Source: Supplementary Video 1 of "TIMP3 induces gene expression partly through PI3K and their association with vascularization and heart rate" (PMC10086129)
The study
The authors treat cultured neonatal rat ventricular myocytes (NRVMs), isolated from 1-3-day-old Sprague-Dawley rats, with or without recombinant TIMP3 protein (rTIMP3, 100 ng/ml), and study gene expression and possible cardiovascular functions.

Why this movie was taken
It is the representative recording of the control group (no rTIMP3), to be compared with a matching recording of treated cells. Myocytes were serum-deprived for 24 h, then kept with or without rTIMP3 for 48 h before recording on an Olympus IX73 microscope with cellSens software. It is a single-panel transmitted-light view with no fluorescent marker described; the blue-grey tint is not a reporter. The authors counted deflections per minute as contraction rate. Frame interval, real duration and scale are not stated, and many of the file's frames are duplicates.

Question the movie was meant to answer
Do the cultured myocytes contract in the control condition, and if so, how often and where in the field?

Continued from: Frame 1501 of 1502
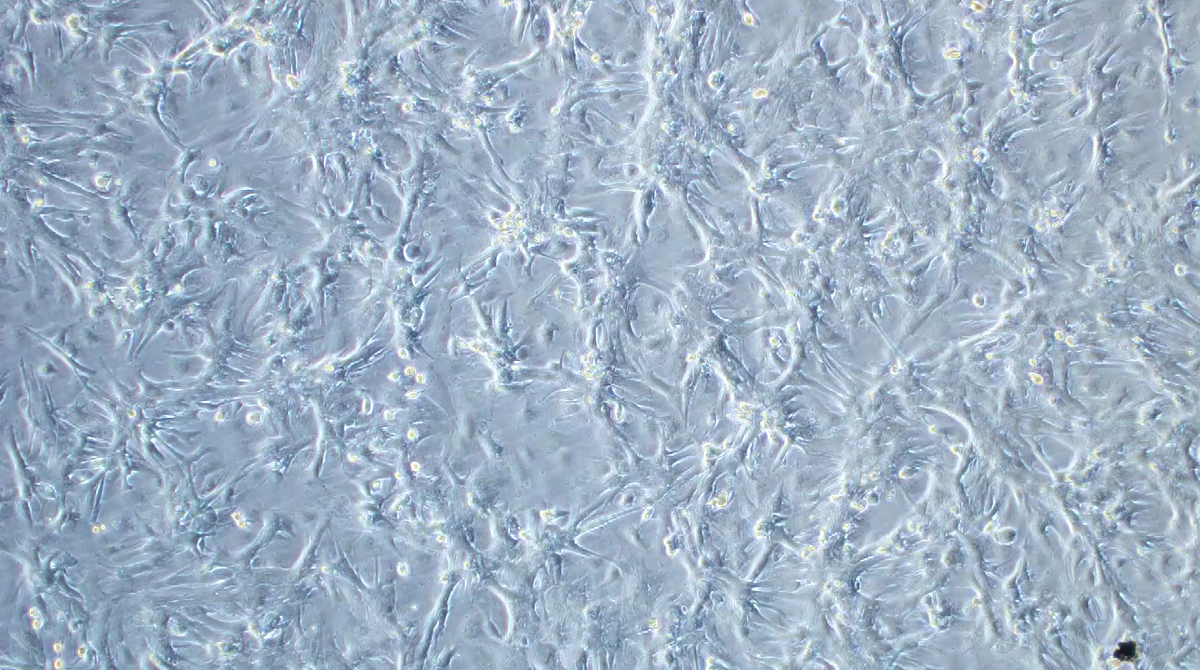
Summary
Neonatal rat ventricular myocytes have spread and joined into a branching network, probably with fibroblasts among them (frame 1). In such cultures generally, spontaneous action potentials admit calcium, myosin shortens the cell, and calcium clearance lets it relax; gap junctions can share the depolarisation.

Here the whole network contracts and relaxes 17 times. Contractions begin near frames 27, 76, 166, 264, 365, 450, 555, 634, 713, 748, 843, 951, 1039, 1122, 1251, 1365 and 1443. In each, strands and clusters across the field pull inward together by about one to two pixels in a field 1200 wide, with a fast rise, a slower release and about 12 file frames at more than half shortening. Flat, cell-poor patches barely move. Between beats the sheet rests, as at frames 361, 553, 949, 1249, 1361 and 1501. Strands and contacts return to the same arrangement each time, which argues against contracture, detachment or migration; a slow drift of the whole field by about two pixels is separate from the beats.

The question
The movie answers most of this. The control cells contract, spontaneously and repeatedly, and they do so throughout the field: every region takes part in all 17 beats, with starts matched to within about three file frames. Beats begin on average 88 file frames apart (standard deviation 23, range 36 to 129), so the rhythm is slow relative to the twitch and irregular, while the strength of shortening hardly varies. Beats per minute cannot be stated for certain because the frame interval is not given. If the file runs in real time at 25 frames per second, which is only a guess, it lasts one minute and the rate is about 17 per minute. The same measurement finds no comparable shared twitch in the companion recording, named as rTIMP3-treated, but one field per group cannot establish an effect.

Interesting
All regions start together, and no cluster twitches on its own between beats. This could mean gap-junction coupling or mechanical linkage through strands and dish. I am confident of the synchrony and favour electrical coupling. Fast calcium or voltage imaging, with and without a gap-junction blocker, would separate them and show where each beat begins.

The interval varies more than threefold, with an early beat near frame 748 and long pauses before frames 1251 and 1365. In other neonatal rat ventricular cultures variable beating is a known property of the pacemaker (PMC9541716). Here a shift between competing pacemaker sites or irregular firing of one would look alike. I am sure of the irregularity, not its cause. Mapping the first site to activate in each beat would distinguish these.

The early beat is as strong as those after long pauses. Either calcium stores refill quickly or the shortening is limited by adhesions on a stiff dish. My confidence in the equal strength is high and in the reason low. Paced beats at set intervals with calcium imaging, repeated on softer gels, would tell.

